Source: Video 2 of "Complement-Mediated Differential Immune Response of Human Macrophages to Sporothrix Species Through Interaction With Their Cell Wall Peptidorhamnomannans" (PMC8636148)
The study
The authors put yeast cells of two fungi that cause sporotrichosis, Sporothrix schenckii and S. brasiliensis, together with macrophages grown from the blood monocytes of healthy volunteers, and test how the macrophages respond and what part serum and fungal cell wall components play.

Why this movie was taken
It is one of a pair, one per species, of live interaction; by file order and legend this one is S. brasiliensis. Macrophages carry LysoTracker Red DND-99 (red, acidic compartments); live yeasts were labelled with FITC (green) beforehand; the grey image shows the cells. About 3 yeasts per macrophage, 37°C, 10% whole human serum, spinning disk confocal. Single panel. Images were taken every 1 min, starting about 5 min after mixing; the legend says up to 30 min, but the file has 60 frames and a separate movie covers 18 h, so the exact span is unsure. No clock is visible; the scale bar label is not reliably legible.

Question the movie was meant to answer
How do macrophages and yeasts behave towards each other over time, and where are the yeasts relative to the macrophages?

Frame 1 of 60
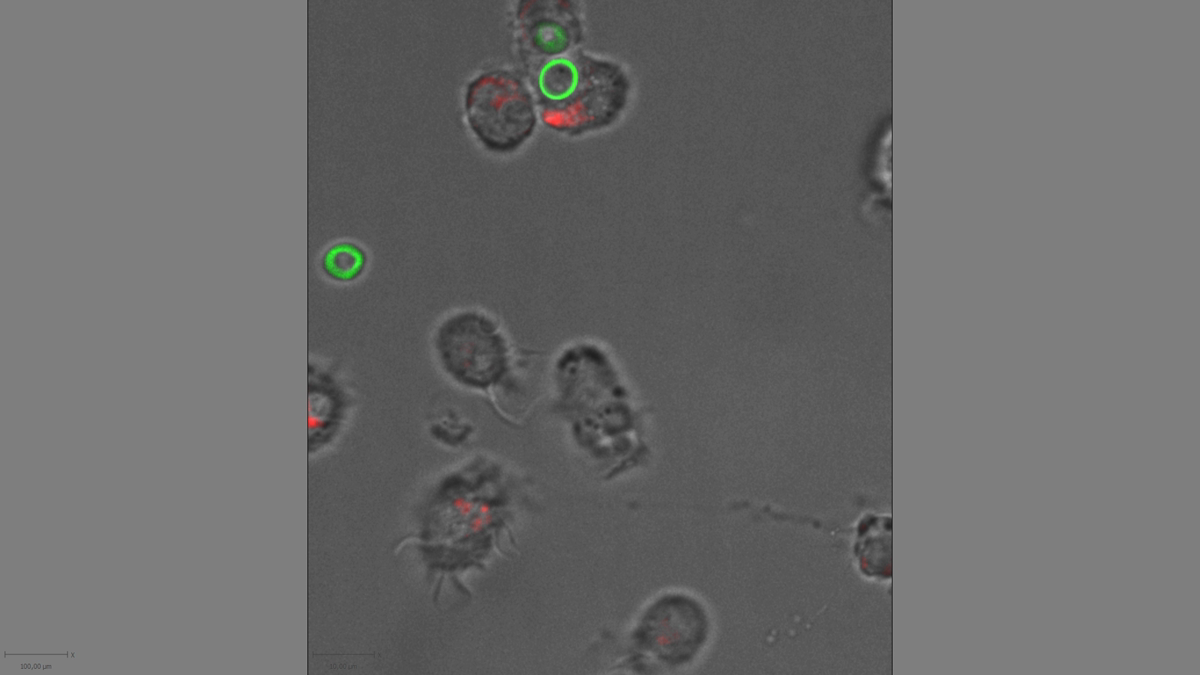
Human monocyte-derived macrophages are meeting live *Sporothrix* yeasts, and the movie follows whether contact becomes engulfment and delivery to acidic compartments. In other fungal systems, macrophages bind wall mannans and β-glucans through lectin receptors, or serum-deposited complement through CR3. Actin then drives membrane around the yeast, and the resulting phagosome acidifies as it fuses with endosomes and lysosomes. LysoTracker reports those acidic compartments, while FITC marks the yeast wall, so each cell appears as a ring.

About five minutes after mixing, the encounter has begun but is uneven. Three macrophages are clustered around two yeasts: one brightly ringed yeast sits against or within a macrophage where the neighbours meet, and a dimmer one overlaps the adjoining cell. A single optical view cannot settle whether either is internalised. The dimmer FITC could mean a different focal depth, weaker labelling, or quenching in an acidifying phagosome. The macrophage at the bright yeast has a strong acidic patch nearby, but no LysoTracker rim surrounds the yeast, so there is no evidence yet of a mature phagolysosome around it.

A third yeast remains free. Several macrophages with no visible yeast extend thin projections, probably filopodia or retraction fibres, and one large cell is vacuolated with little LysoTracker signal.

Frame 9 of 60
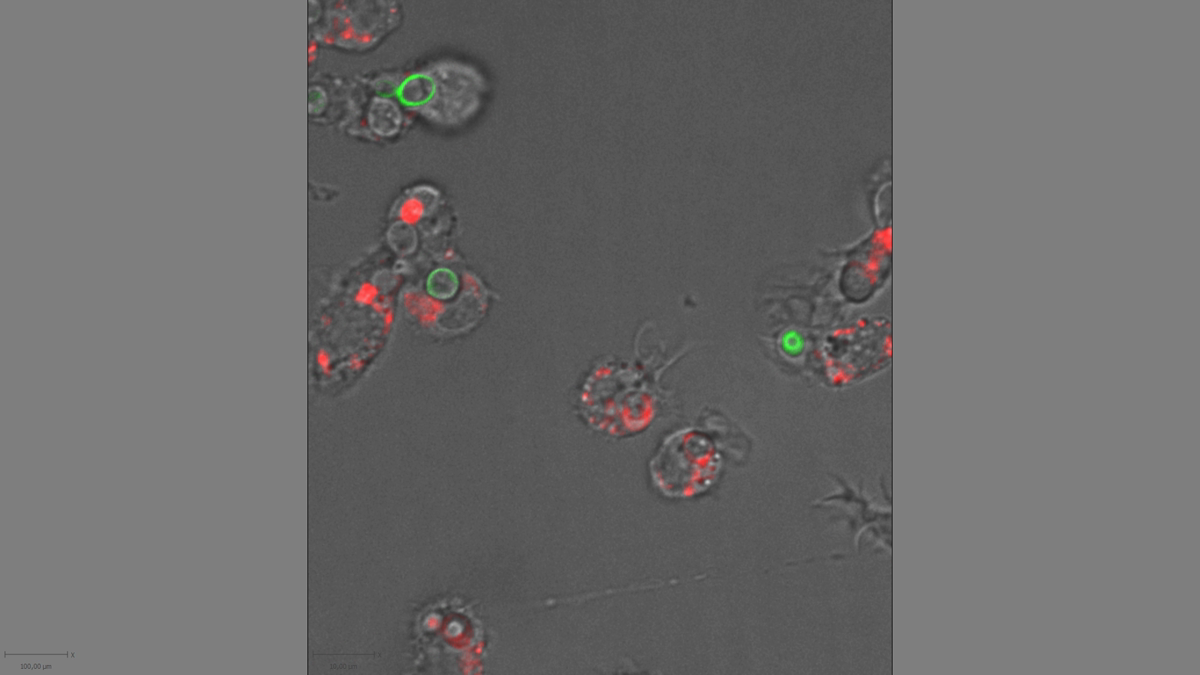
Macrophages have captured a yeast, and one has probably engulfed it. Two cells extended projections toward a yeast lying between them; by the next frame they had met around it, and its ring now lies inside the outline of the lower macrophage. This probably reflects receptor binding followed by actin-driven closure of a phagocytic cup, although one optical plane cannot prove sealing. The yeast may be the free one seen earlier.

Its FITC ring then dimmed while a yeast in the neighbouring cluster stayed bright, so general bleaching is unlikely. Acid quenching in the phagosome is possible but not required: another yeast, still free and touching no macrophage, lost its FITC completely for one frame and shone again as it met a macrophage's spread margin, so focus alone can remove this signal. LysoTracker compartments lie beside the captured yeast without encircling it.

Elsewhere, LysoTracker curves around round bodies lacking clear FITC: vacuoles, or yeasts whose label is lost, quenched or out of focus. The vacuolated macrophage I treated as yeast-free briefly showed two dim FITC bodies, then rounded up in the centre of the group, where a LysoTracker crescent now curves around a round body. It had probably already taken up yeasts.

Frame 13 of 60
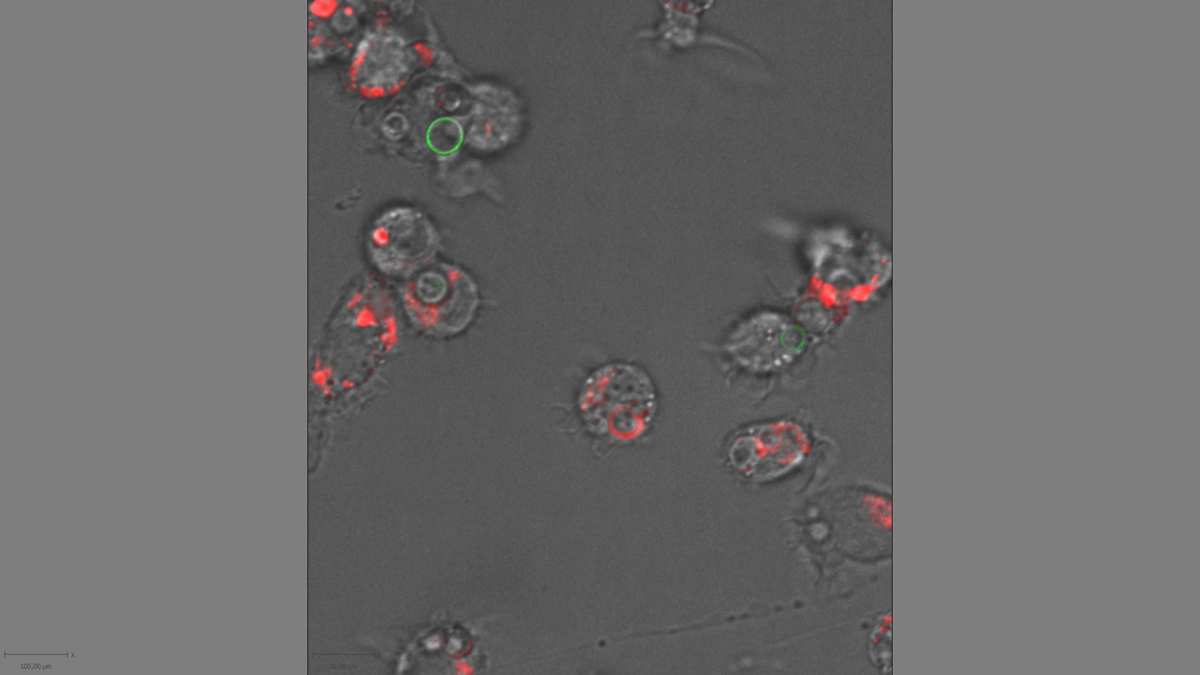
A macrophage at the edge of the right-hand cluster is drawing in a yeast it had caught on its spread margin. The yeast sits on the thin lamella at first, reaches the cell body about a minute later, and then lies within the macrophage's outline, close to a neighbour by the end. Actin-driven retraction of the captured membrane probably pulls it in, though a yeast lying above the cell is not excluded.

In the central macrophage, a LysoTracker crescent has become an almost complete rim around a round body. This suggests a phagosome fusing with lysosomes. The body has no FITC now, but this cell briefly showed two FITC bodies at the start, so a yeast is likelier than an empty vacuole.

FITC loss alone cannot be read as acidification: the captured yeast's signal disappears for one frame while its wall stays visible in transmitted light, returns at full strength and then dims again, so single drops may be focus or detection. The yeast in the three-cell cluster, however, stays dim and fades further, which still fits acidification without proving it.

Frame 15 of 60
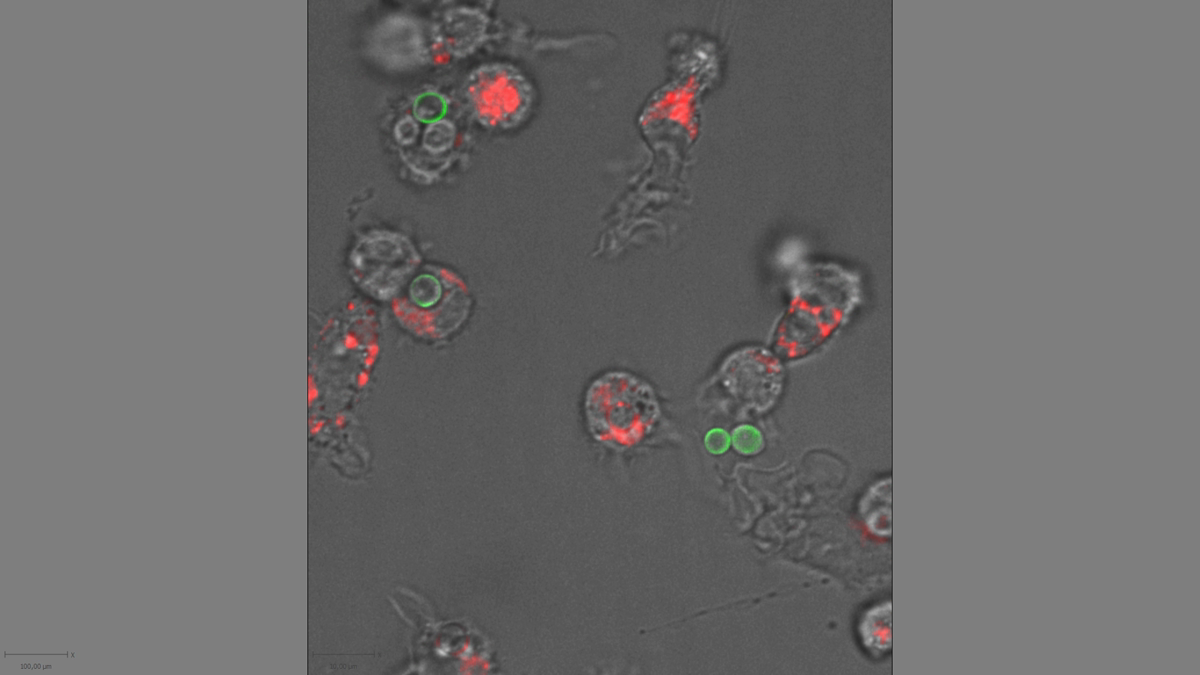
Macrophages are now searching and reaching more actively, and two bright yeasts have come within their range. The macrophage holding the recently captured yeast pushes out a ruffled protrusion, and a minute later two touching yeasts lie at its tip. A spread neighbour fans a thin, folded lamella toward the same pair. Actin polymerisation probably drives both extensions; whether they follow fungal or complement-derived cues or random probing is unclear. The yeasts may have drifted or settled in; the unequal pair could be mother and bud, and neither looks engulfed.

A third macrophage crawls into the field behind a leading edge that changes from spiky projections to a broad ruffle, its LysoTracker compartments held behind it in the cell body.

I should withdraw fading as support for acidification in the three-cell cluster: that yeast's FITC ring brightens again, still without a closed LysoTracker rim. The captured yeast is no longer visible, so its fate is unresolved.

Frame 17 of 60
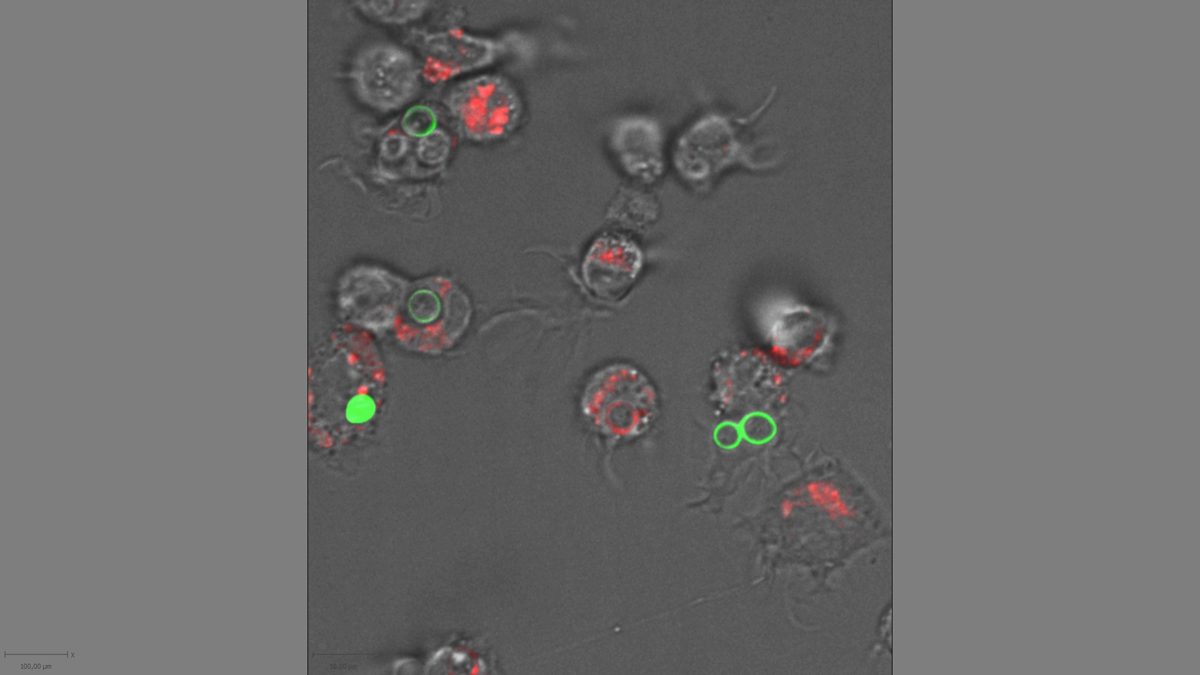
The macrophage that was reaching toward the yeast pair has now made contact. The two yeasts, still joined, move from its protrusion to the edge of the cell body, and its membrane projects past them. Receptor binding and actin-driven retraction probably draw them in as one load. A pair wider than a single yeast may be slower to enclose, and no LysoTracker compartment surrounds it yet; this cell shows only sparse LysoTracker spots, unlike its acid-rich neighbour.

A second capture has begun in the elongated macrophage beside the three-cell cluster. A brightly FITC-filled yeast appears at its margin, then lies within its outline against an acidic spot. The filled signal may mean a stained, damaged cell interior or simply saturation, and the yeast could still lie on top of the cell.

In the central macrophage the LysoTracker rim has closed into a thin ring, strengthening the case for an acidified compartment; a yeast is the likeliest content, given the FITC this cell showed at the start.

The migrating macrophage advances about two cell diameters, then shortens and rounds up. That is fast for a macrophage, so frames may be more than a minute apart.

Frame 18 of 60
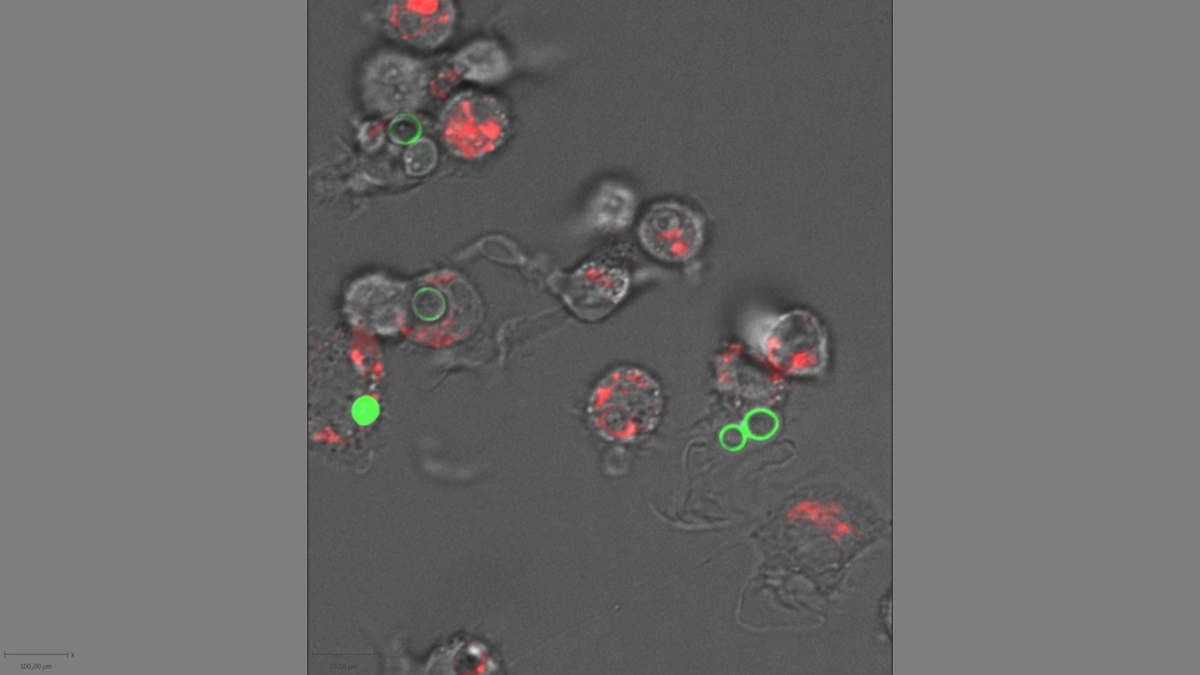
The macrophages keep probing and regrouping while the captured yeasts stay put. The migrating macrophage swings out a long, looped membrane extension toward the cell holding the ringed yeast. This is probably an actin-driven sheet whose folded edge shows as a loop; whether it is directed at the yeast is unknown. Its upper neighbour pulls in its projections, rounds up and ends beside it, more than a cell diameter away. Such a jump suggests weak attachment or a longer frame interval. LysoTracker compartments now show in that cell next to an FITC-free round body.

The joined yeasts remain brightly ringed at the macrophage's edge while thin membrane folds spread past them, so capture has not visibly become engulfment. The LysoTracker rim in the central rounded macrophage persists.

In the group above the ringed yeast's host, one macrophage holds three round bodies. One keeps a clear FITC ring, and a second, pale until now, shows a faint one. That favours yeasts with weak, quenched or out-of-focus label over empty vacuoles.

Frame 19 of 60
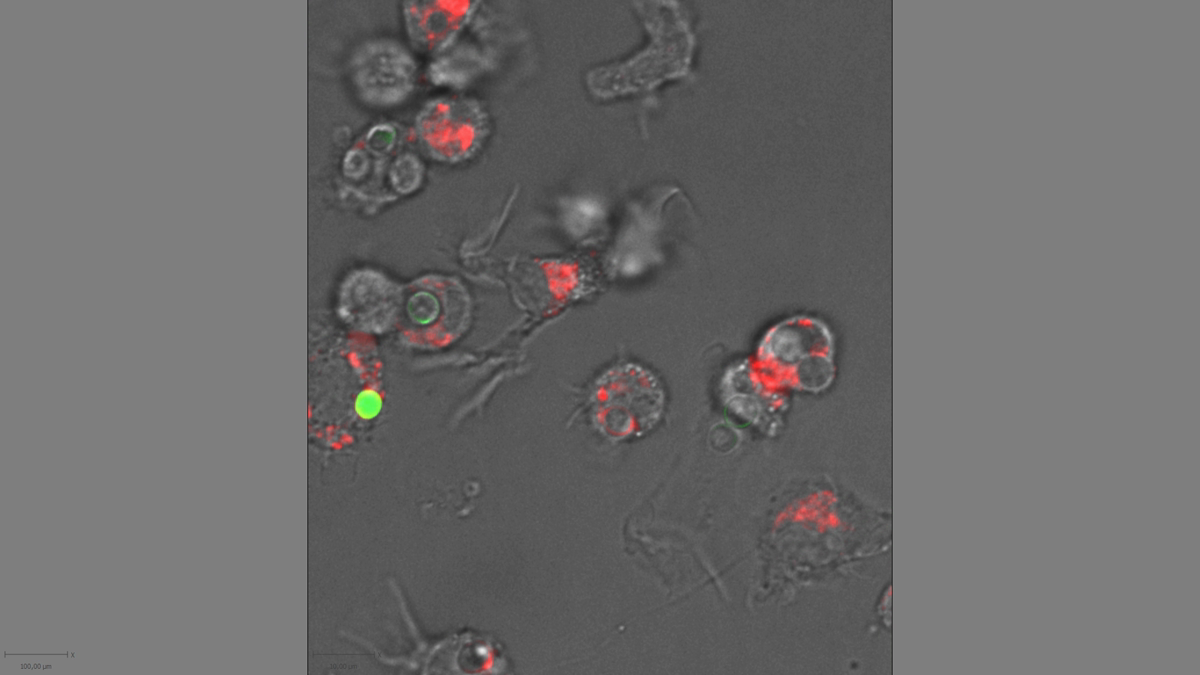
The macrophage holding the joined yeasts appears to be taking them in unevenly: it has rounded up, and the larger yeast now overlaps its cell body while the smaller still protrudes. This fits a phagocytic cup advancing over one partner first, though the larger yeast could lie above or below the cell. Both rings lose most of their FITC, including the one still outside, so acidification is a poor explanation. Other rings dim too, which points to focus or detection. Strong LysoTracker signal gathers where this cell meets its neighbour, which now shows two FITC-free round bodies, perhaps yeasts or vacuoles.

The macrophage with three round bodies has pulled in its fringe; one body keeps only part of its FITC ring. The filled yeast now overlaps LysoTracker signal in or around it. Bleed-through is unlikely, because the same yeast was just as bright in the previous frames with almost none.

The migrating macrophage replaces its loop with branching projections toward the ringed yeast's host, its acidic compartments massed behind them.

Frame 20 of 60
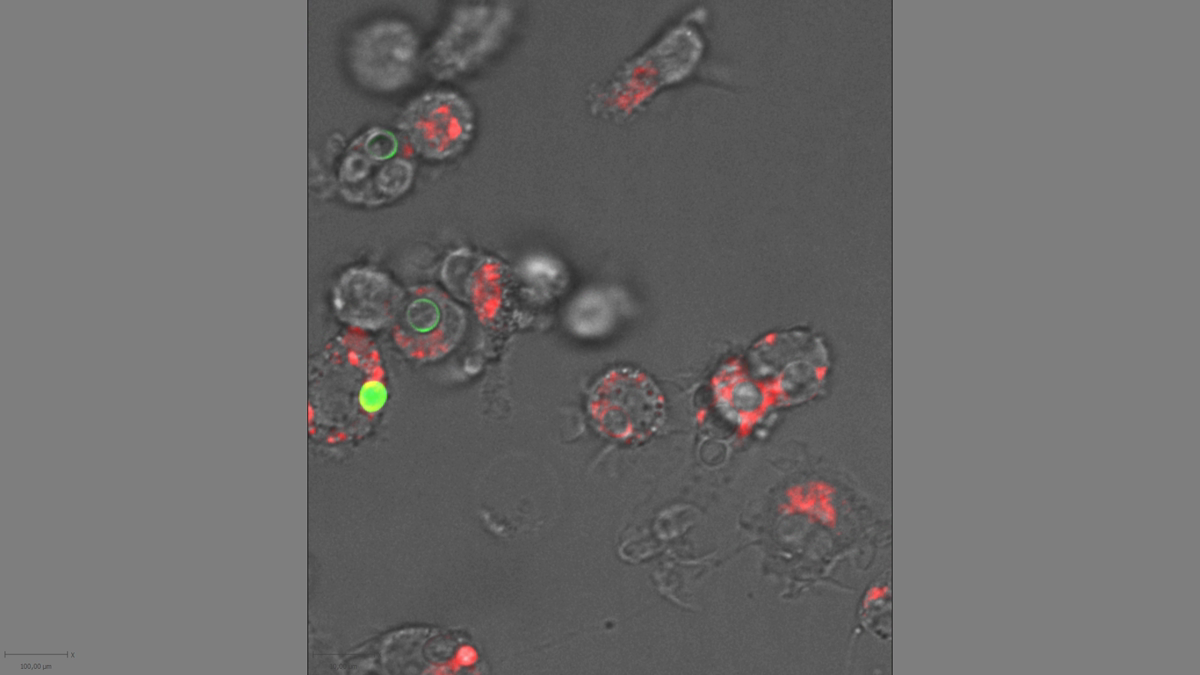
The migrating macrophage has crawled up against the host of the ringed yeast. Its branching projections are gone and a smooth lobe presses on that host, with acidic compartments behind the lobe and a granular tail drawn out to one side. Actin-driven protrusion followed by actomyosin contraction probably moved the body up. The yeast stays inside its host's outline, so there is no visible competition or transfer.

Where the joined yeasts were captured, dense LysoTracker now largely surrounds a round FITC-free body. This suggests lysosomes gathering at a phagosome, but they may not be the captor's own: it had only sparse spots, while its body-laden neighbour was already acid-rich and now overlaps it. The smaller partner still protrudes. FITC rings elsewhere have brightened while the pair's are gone, so a general detection drop no longer explains the loss; local focus remains likely because the exposed yeast lost its label too.

In the macrophage with three round bodies, one body regains a full FITC ring, supporting a yeast there, without a LysoTracker rim.

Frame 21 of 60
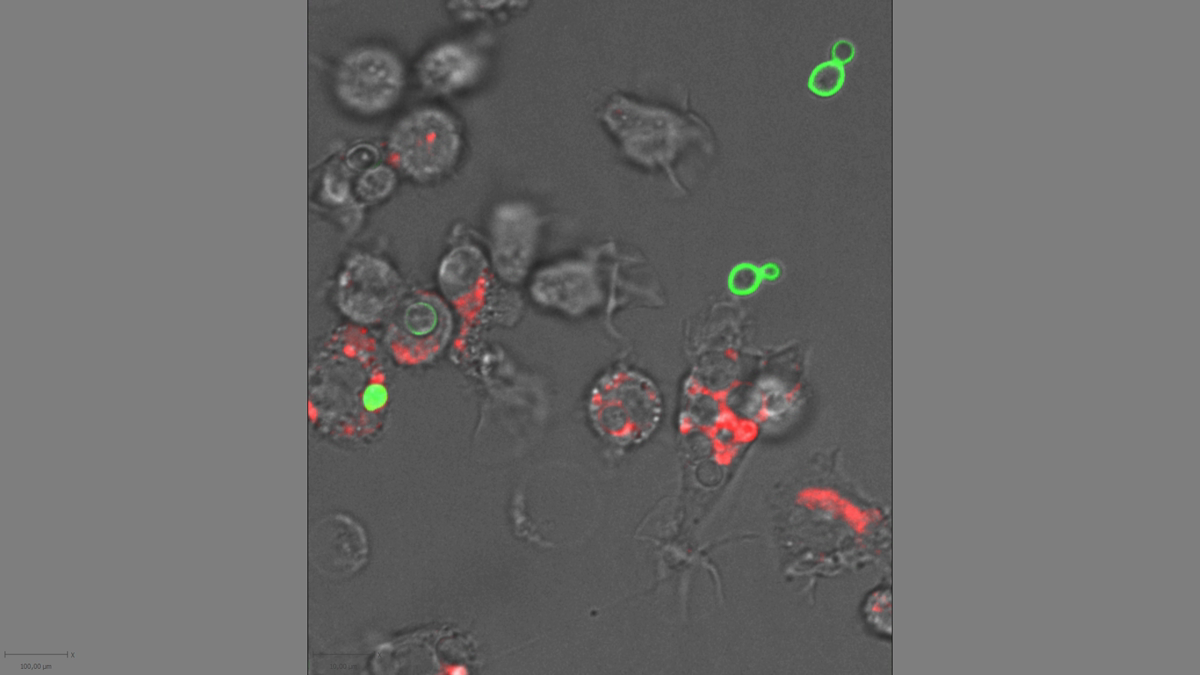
A macrophage loaded with several round bodies is reaching from the site where the joined yeasts were captured. It stretches into a long bipolar cell, with a ruffled lamella almost touching a newly arrived budding yeast and a spray of spiky projections at the other end. Actin assembly probably drives both ends, so the reach toward the yeast need not be directed. This pair and a second free one are clearly mother and bud, which supports reading the earlier joined pair the same way. FITC on both buds suggests they mostly formed before labelling.

The cell is probably the acid-rich neighbour, or that neighbour overlapping the captor, because the captor showed no such cargo three frames earlier. The round body that had protruded now lies within its outline, so the smaller partner may be enclosed. LysoTracker is packed between several FITC-free bodies, consistent with multiple phagosomes or vacuoles.

Two rounded macrophages near the centre elongate, one unfurling a folded sheet, while the migrating macrophage spreads a thin veil away from the ringed yeast's host. That yeast stays put, with LysoTracker massed to one side but no rim. The macrophage with three round bodies loses its FITC ring again, so that signal remains unreliable.

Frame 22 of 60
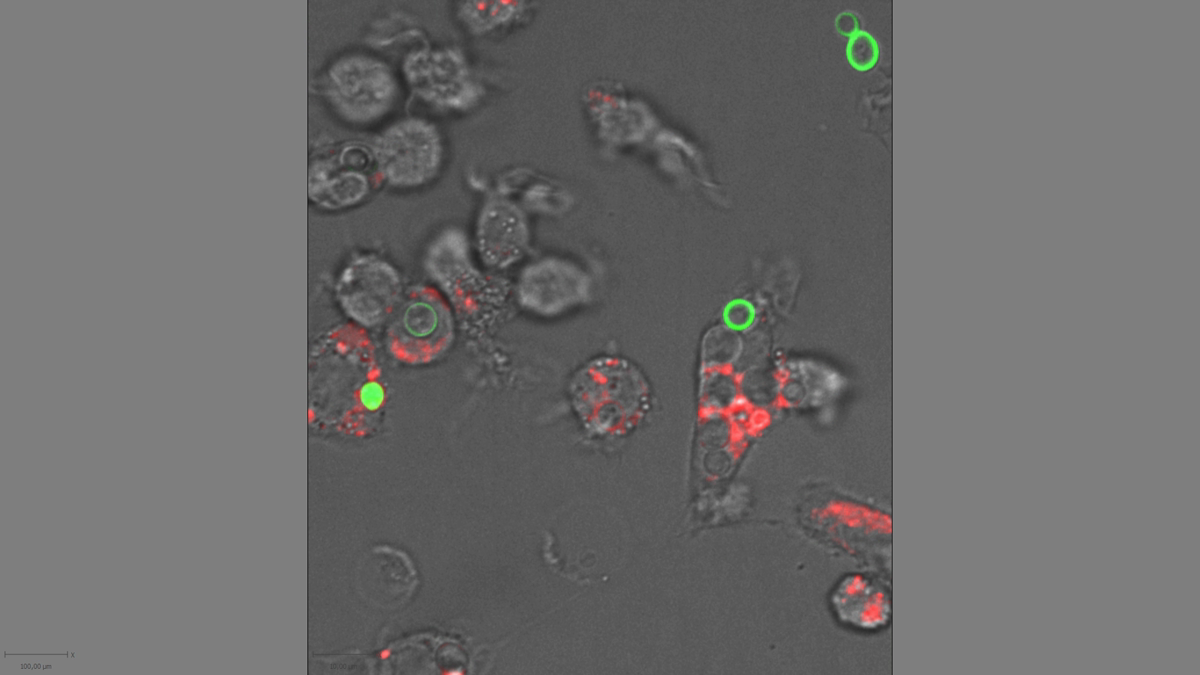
The loaded macrophage has caught a yeast. The ringed yeast that lay just beyond its lamella now sits against the top of its cell body, with membrane projecting past it. Receptor binding and actin-driven retraction probably pulled it in, as with the earlier pair. Its bud is no longer visible, most likely because the pair has tipped out of the focal plane. It still bulges at the margin with bright FITC and no LysoTracker rim, so it is captured but not clearly engulfed.

The same cell has withdrawn its opposite spray of projections into a ruffled lump, so it now favours the yeast-bearing end. LysoTracker remains wedged between its FITC-free bodies, whose dark interiors fit yeasts with lost label or non-acidic vacuoles; one could be the nucleus. The granular cell pressed against its flank has little LysoTracker and may be the original captor of the joined pair.

In the ringed yeast's host, LysoTracker now lies on opposite sides of the yeast but stays separated from its wall, so fusion is not shown. The neighbouring migrating macrophage has lost its veil. The other budding yeast remains free.

